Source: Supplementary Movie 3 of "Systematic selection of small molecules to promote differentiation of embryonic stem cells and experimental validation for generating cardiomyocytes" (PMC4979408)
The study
The authors use gene expression data and predicted protein targets to pick four drugs (butyrate, famotidine, prilocaine, bethanechol), and test what each does when mouse embryonic stem cells (strain RB20, C57BL/6) are put through a cardiac differentiation protocol. Cells form embryoid bodies in hanging drops for two days, stay in suspension to day 7, then are plated on gelatin-coated dishes until about day 13-15.

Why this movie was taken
It belongs to a set of four movies used for visual comparison of plated embryoid bodies, with each compound given on days 2-7. The caption does not say which compound or control (untreated, or DMSO for famotidine) is shown, nor the exact day, so the treatment is unsure. It appears to be a single transmitted-light view with no fluorescent marker; black side bars are only frame padding. No clock or scale bar is visible in the frames provided; frame interval and scale are not given, and many frames are repeats.

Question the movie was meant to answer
Does any part of the plated culture move or contract, and if so where, how strongly and how regularly?

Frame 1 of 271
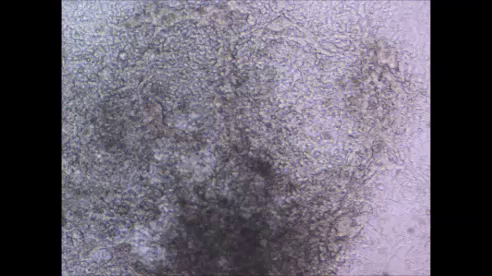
A mouse embryoid body has attached to gelatin and spread into a multilayered outgrowth. Its thick core, where stacked cells absorb and scatter the most light, is the dense mass low in the view; around it the cells form a thinner, granular sheet that gives way on one side to sparse, flat cells on the dish. Such bodies are known to produce mixed derivatives of all three germ layers, so cardiomyocytes, if present, probably sit as islands among fibroblast-like, endothelial and other cells. The dense ridges and patches outside the core are thicker tissue, but without a marker their cell types cannot be named.

In stem cell-derived cardiomyocytes generally, spontaneous pacemaker depolarisation, aided by calcium cycling from internal stores, opens calcium channels; released calcium lets myosin pull on actin, and gap junctions carry the beat to neighbours. A working island would therefore shorten together, drag the attached tissue inward, then recoil.

The movie asks whether such a network formed after the day 2-7 treatment, which is unidentified here. A single frame shows a cohesive, well-attached culture, but it cannot distinguish resting muscle from contracted muscle or from non-muscle tissue. Repeated, local displacement that returns to its starting position would be the evidence for beating.

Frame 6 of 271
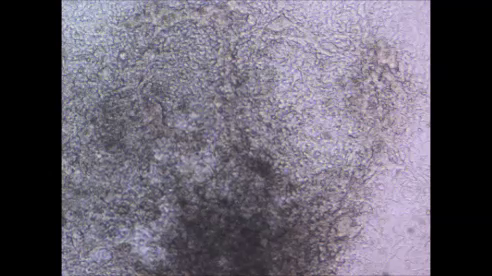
The embryoid body contracts once and has almost recoiled by the end of this interval. At frames 4-5 the upper core and the pale tissue on the flank away from the sparse cells are pulled inward together, toward the dense core. The upper core moves most, by about 1% of the core's width, and the dark shoulder ridge moves much less. By frame 6 nearly all of that displacement is gone. The flank facing the sparse cells now shows a slight inward pull of its own, so it probably shortens or relaxes later. The outer sheet and the thick cell patch near the edge hold still, so the dish itself did not move.

A fast, shared inward pull that reverses within a few frames is what a cardiomyocyte network would produce: calcium release lets myosin shorten the cells, junctions and matrix pass the pull to passive neighbours, and calcium removal with elastic recoil restores them. Slow non-muscle actomyosin tension would not release so quickly. The cell type is inferred from the movement, since nothing is labelled, and a single event cannot yet show a rhythm.

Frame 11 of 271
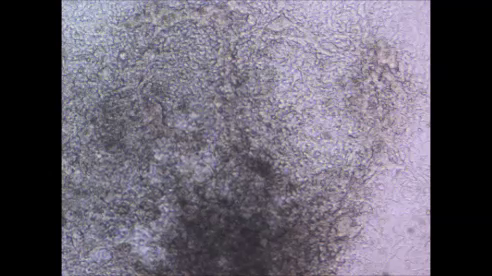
The embryoid body finishes recoiling and comes to rest. The upper core and both flanks creep back over the last small part of their path, by amounts near the limit of what can be followed, and then hold their positions. The outer sheet stays anchored throughout.

The inward pull just before was therefore fully reversible. In cardiomyocytes generally, this phase follows calcium removal from the cytoplasm: myosin lets go, and the stretched matrix, junctions and gelatin adhesions pull the tissue back to its starting length. The fast return followed by a slow tail probably reflects that passive, viscous recoil of thick tissue, although lingering crossbridge activity could also contribute. The pacemaker cells, if present, should now be drifting back toward threshold.

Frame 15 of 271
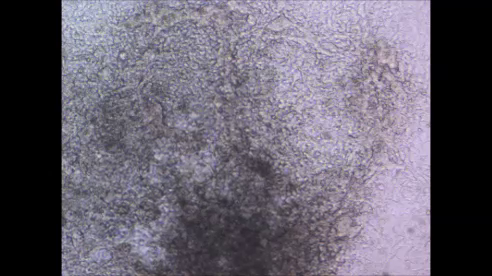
The embryoid body rests. The upper core, the dark shoulder ridge, the pale flank cells and the neighbouring thin sheet all keep the same spacing, with no inward pull or recoil.

After the contraction at frames 4-5 this is best read as the relaxed phase of a beating tissue. In stem cell-derived cardiomyocytes generally, cytoplasmic calcium is low at this stage, and the membrane depolarises slowly until the next beat fires. The tissue holds its resting shape because steady tension in the cell sheet balances its adhesions to the gelatin. A rest that already lasts longer than the contraction did shows that shortening takes up only a small part of the time.

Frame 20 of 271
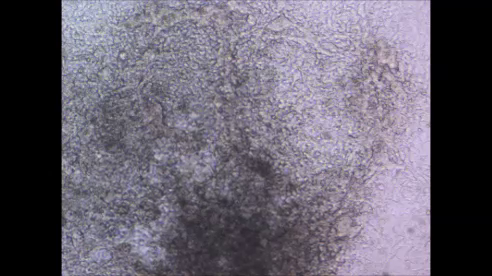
The embryoid body is still at rest: the upper core, the ridge on its shoulder, the pale flank cells and the outgrowth's edge all hold their spacing. The tissue has now stayed relaxed since the recoil that followed frame 5, a much longer spell than the contraction itself.

This is probably the slow part of the cycle, in which pacemaker current and calcium leaking from internal stores bring cardiomyocytes back to threshold, a process with no mechanical sign in transmitted light. The resting shape also matches the one before the contraction, so the beat left no lasting strain and the adhesions were not torn. Nothing here can be credited to the unidentified treatment.

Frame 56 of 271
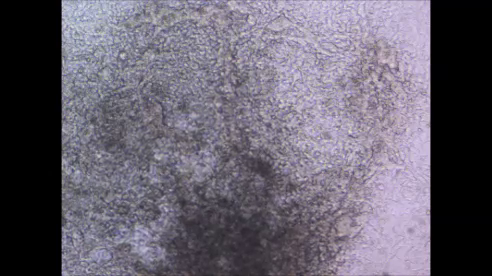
The embryoid body beats twice more, with inward pulls at frames 22-25 and 40-43. Counted from the one at frame 4, the onsets are about 18 frames apart, so the contractions are spontaneous and, so far, regular.

Each beat has an order. At frames 22 and 40 the upper core and the flank away from the sparse cells are at their greatest displacement, drawn toward the dense core by about 1% of its width. Two frames later that side has largely recoiled, while the flank facing the sparse cells is now drawn farther inward, toward its own side of the core. By frames 26 and 44 almost everything is back at rest. A wave of excitation passing through gap junctions would probably make one side of a cardiomyocyte network shorten before the other, although slower relaxation of the second flank, or mechanical drag by the first, could contribute.

The outer sheet, the thick patch near the edge and the sparse cells do not move, so the strain fades across adherent tissue around the core. The tissue returns to the same architecture after each beat, so neither beat left visible damage or lasting deformation.

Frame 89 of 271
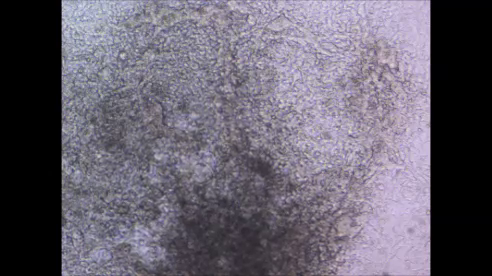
The embryoid body beats twice in this interval, at frames 58-61 and 76-79, and then rests to the end. In the second beat the upper core and the flank away from the sparse cells are pulled inward first. The flank facing the sparse cells follows about two frames later, as the first side recoils. In the first beat only the start and the recoil are caught: a slight pull on the first side at frame 58, and an inward-drawn second side at frame 60.

Both beats look weaker than the earlier ones, but the camera's distinct images come only about every second frame, so the brief peak probably fell between them. Unequal calcium release need not be invoked. The spacing stays close to 18 frames, as a pacemaker-driven cardiomyocyte network would give.

The outer sheet and its attached edge hold still throughout, and from about frame 80 to 89 the core and ridge are back at rest. The contractile strain therefore stays confined to the core and its flanks.

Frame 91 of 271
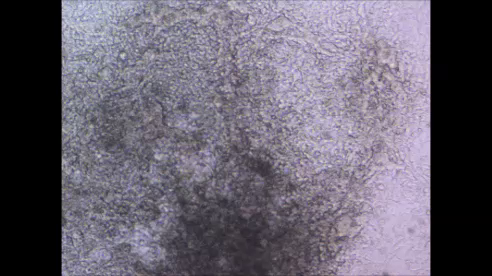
The embryoid body shows no measurable shortening or recoil over this very short interval. The ridge on the core's shoulder, a small bright spot beside it and individual rounded cells in the thinner sheet all keep their spacing. Fine texture changes at frame 91, but it does so across the whole outgrowth, including the well-anchored outer cell patch, and without a common direction of pull. A contracting island would instead drag neighbouring landmarks toward itself, with strain fading outward. The texture change is therefore better explained by an image refresh than by muscle.

Underneath, the tissue is in the resting phase between beats. The last inward pull ended about ten frames ago, and earlier rests lasted longer than that. In cardiomyocytes generally, the membrane would now be drifting toward threshold while resting tension is balanced by junctions and gelatin adhesions.

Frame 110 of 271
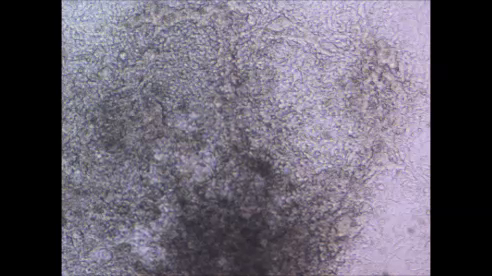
The embryoid body beats once in this interval, at frames 94-97, then rests to the end. The upper core and the pale tissue on the flank away from the sparse cells are drawn toward the dense core at frame 94. At frame 96 they are already relaxing, while the flank facing the sparse cells is pulled inward. By frame 98 nearly all the displacement is gone, and the outer sheet never moves.

The displacement caught here is about half that of the largest earlier beats, but with so few distinct images per beat the peak was probably missed. The beat comes about 18 frames after the last, and the same side leads again. A stable order from beat to beat would fit excitation starting at a fixed site and spreading through coupled cells, though unequal speeds of contraction in the two regions could give the same sequence. The long, quiet rest that follows, with the ridge and core patches holding their spacing, is the relaxed part of the cycle.

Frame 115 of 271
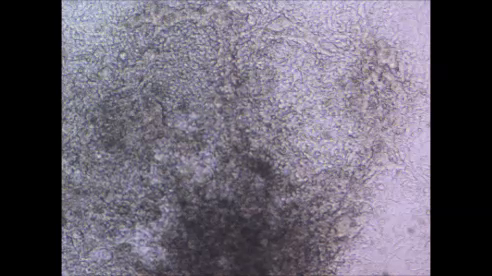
The embryoid body is contracting at the end of this interval. It is at rest until frame 112, when the upper core and the flank away from the sparse cells are drawn toward the dense core while the opposite flank has not yet moved. At frames 114-115 that opposite flank, facing the sparse cells, is pulled inward too, and the shoulder ridge is drawn toward the core with it. The whole rim of the core now converges on its centre, while the outer sheet stays anchored.

The two images catch the activation order directly. One side shortens first and the other joins about one image later, as expected if a calcium-triggered contraction spreads through gap junctions across a cardiomyocyte network. Passive drag from the first side is a weaker explanation, because the second flank moves toward its own side of the core rather than following the first. The deepest core has too little contrast to track well, so its shortening is inferred from the rim converging on it. Recoil has not yet begun on the second side.

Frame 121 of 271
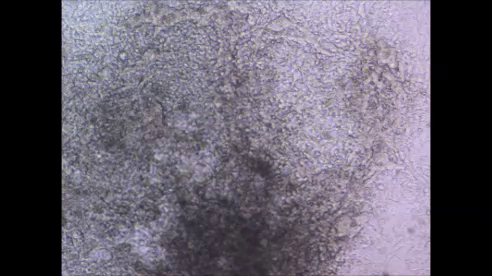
The embryoid body relaxes. The contraction still held at frame 115 is released in a single quick step at frame 116: the upper core, the shoulder ridge and both flanks move outward together to within a small fraction of their resting positions, then stay nearly still to the end. The bright mark deep in the core and the anchored sheet hold their places.

This is the recoil half of the beat that began at frame 112. In cardiomyocytes generally, calcium is pumped back into internal stores and out of the cell, crossbridges detach, and the stretched matrix and adhesions spring the tissue back. The release takes no longer than one image step, far faster than slow non-muscle actomyosin remodelling would normally allow. The tissue then enters its resting phase, with no sign of lasting strain.

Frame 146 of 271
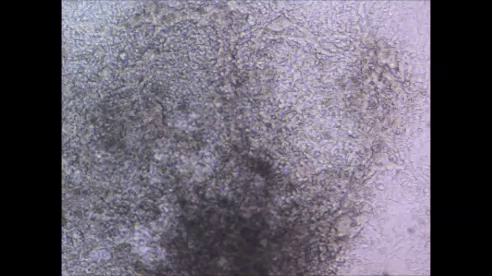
The embryoid body rests, beats once at frames 130-133, and rests again to the end. At frame 130 only the upper core and the flank away from the sparse cells are being drawn inward. At frame 132 the flank facing the sparse cells and the shoulder ridge have joined, so the whole rim of the core converges at nearly its greatest displacement. By frame 134 the tissue has recoiled almost completely, with the outer sheet anchored throughout.

The beat comes about 18 frames after the one before, and the same side leads, so the rhythm and the order of contraction both hold. A cardiomyocyte network paced from one place and coupled through gap junctions would behave in this way. The core returns to the same architecture after each shortening: junctions, matrix and gelatin adhesions store the strain elastically and give it back, without detachment or creep.

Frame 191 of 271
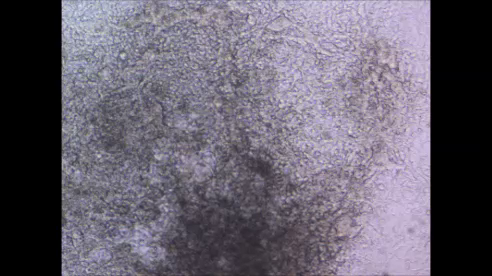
The embryoid body beats three times here, at frames 148-151, 159-163 and 177-180, and one of these beats is early. The first two begin only about 10-11 frames apart instead of 18; the third then follows the early one by about the usual 18.

The early beat pulls the upper core and both flanks inward at least as far as the regular ones, and the flank away from the sparse cells again peaks first. It therefore probably spread through the tissue by the usual route, and calcium stores had recovered enough for a full contraction. A normal interval counted from the early beat, with no compensating pause, would fit a pacemaker that fired prematurely or was reset. In spheroids of human stem cell-derived cardiomyocytes, a stimulus can shift the phase of the beat in this way (PMC12900431). A few images lost from the recording during the rest could mimic the same thing, and the movie cannot rule that out.

At frame 181 fine texture changes over the whole view as an image refresh, while the tissue is still completing its last recoil. The outer sheet stays anchored throughout, and the core has returned to its resting shape by the end.

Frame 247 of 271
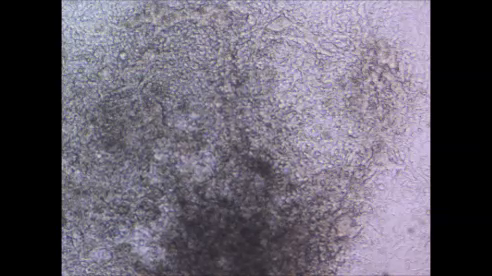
The embryoid body beats three times in this interval, at frames 195, 213 and 231-235, about 18 frames apart, so the regular rhythm persists after the early beat near frame 159. In each, the upper core and the flank away from the sparse cells are drawn toward the dense core by nearly their full amount. In the last two the flank facing the sparse cells and the shoulder ridge are moving inward as well. At frame 195 that second flank has hardly started, because the image falls early in the beat. At frame 233 the first side has mostly recoiled while the second is still drawn in, which repeats the earlier order.

The equal spacing and similar strength suggest a stable pacemaker, with calcium stores refilled fully between beats. The tissue comes back to the same resting positions after every contraction, and the outgrowth's edge stays anchored, so the matrix and gelatin adhesions absorb each pull elastically. No fatigue or loss of attachment is visible.

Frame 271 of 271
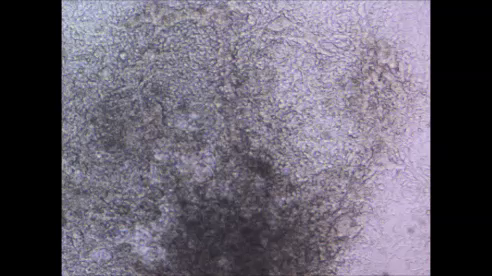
The embryoid body beats twice more, at frames 249-253 and from frame 267 to the end, again about 18-19 frames apart. At frame 249 the whole rim of the core converges, with the shoulder ridge and both flanks drawn inward, and two frames later it is recoiling. The final beat is caught only at its edges: a slight pull on the leading flank at frame 267, and both flanks still partly drawn in at frame 269. The movie therefore ends during a recoil.

At frame 271 texture and contrast also change across the whole view, including the thin upper sheet and the outer cell patch. That change has no direction of pull and is an image refresh, separate from the beat underneath it.

Across the movie the core and its flanks have contracted rhythmically, while the outer sheet, the thick patch near the edge and the sparse cells stayed still. A coupled cardiomyocyte network in and around the core is the best explanation, although no marker confirms it. With the treatment unknown, the beating cannot be credited to any drug.

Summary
In stem cell-derived cardiomyocytes generally, pacemaker depolarisation releases calcium, myosin shortens the cells, and calcium removal plus elastic recoil restores them. This embryoid body, a thick core within a cell sheet anchored to gelatin, beats throughout the movie and returns to the same architecture each time.

Sixteen contractions begin near frames 4, 22, 40, 58, 76, 94, 112, 130, 148, 159, 177, 195, 213, 231, 249 and 267. In each, the tissue around the core is drawn inward and released within about two or three distinct images, roughly a quarter to a third of the cycle. The upper core and the flank away from the sparse cells move first. The flank facing the sparse cells follows by about one frame and relaxes last. The outer sheet, the thick patch near the edge and the sparse cells do not move.

A coupled cardiomyocyte network in and around the core is the likeliest source, but the cell type is unproven without a marker. Whole-view texture changes at frames 91, 181 and 271 are image refreshes, not beats. A companion movie with the same refreshes shows no such inward movement, so compression does not explain the beating.

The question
Answered for this view. Part of the culture contracts: the upper core, the shoulder ridge and both flanks, all converging on the dense core. The strongest pull, in the upper core, moves tissue by about 1% of the core's width, which is modest but clear and spreads over roughly a third of the view at its peak. Absolute strength cannot be given without a scale. The rhythm is regular, one beat about every 18 frames (about 17-19), except for one early beat about 10-11 frames after the beat at frame 148. Rate in seconds, treatment and drug effect remain unknown.

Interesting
1. The early beat near frame 159 is as strong as the others, keeps the same order of movement, and is followed by a normal interval with no compensating pause. It could be a premature beat that reset the pacemaker; stimuli shift beat phase in human stem cell-derived cardiac spheroids (PMC12900431). Images lost from the recording during the rest would look the same. Low confidence. Check the original file, then record field potentials or calcium for longer.

2. The two sides of the core contract in sequence in every beat where the images catch it. A wave of excitation from a fixed pacemaker near the leading flank is probable, but slower contraction or mechanical drag on the second side could contribute. Moderate confidence in the order, low in the cause. Image calcium or voltage faster, and repeat with gap junctions blocked; if conduction sets the order, the second side should be delayed further or drop out.

3. The beats look unequal, faint near frames 58, 94 and 267, but they fall onto one common time course once their timing relative to the images is allowed for. With only about eight distinct images per beat, the peak is often missed, so true strength may hardly vary. Moderate confidence. Film faster, tracking displacement together with a calcium dye, and stain for cardiac troponin T to show which moving tissue is muscle and which is dragged.

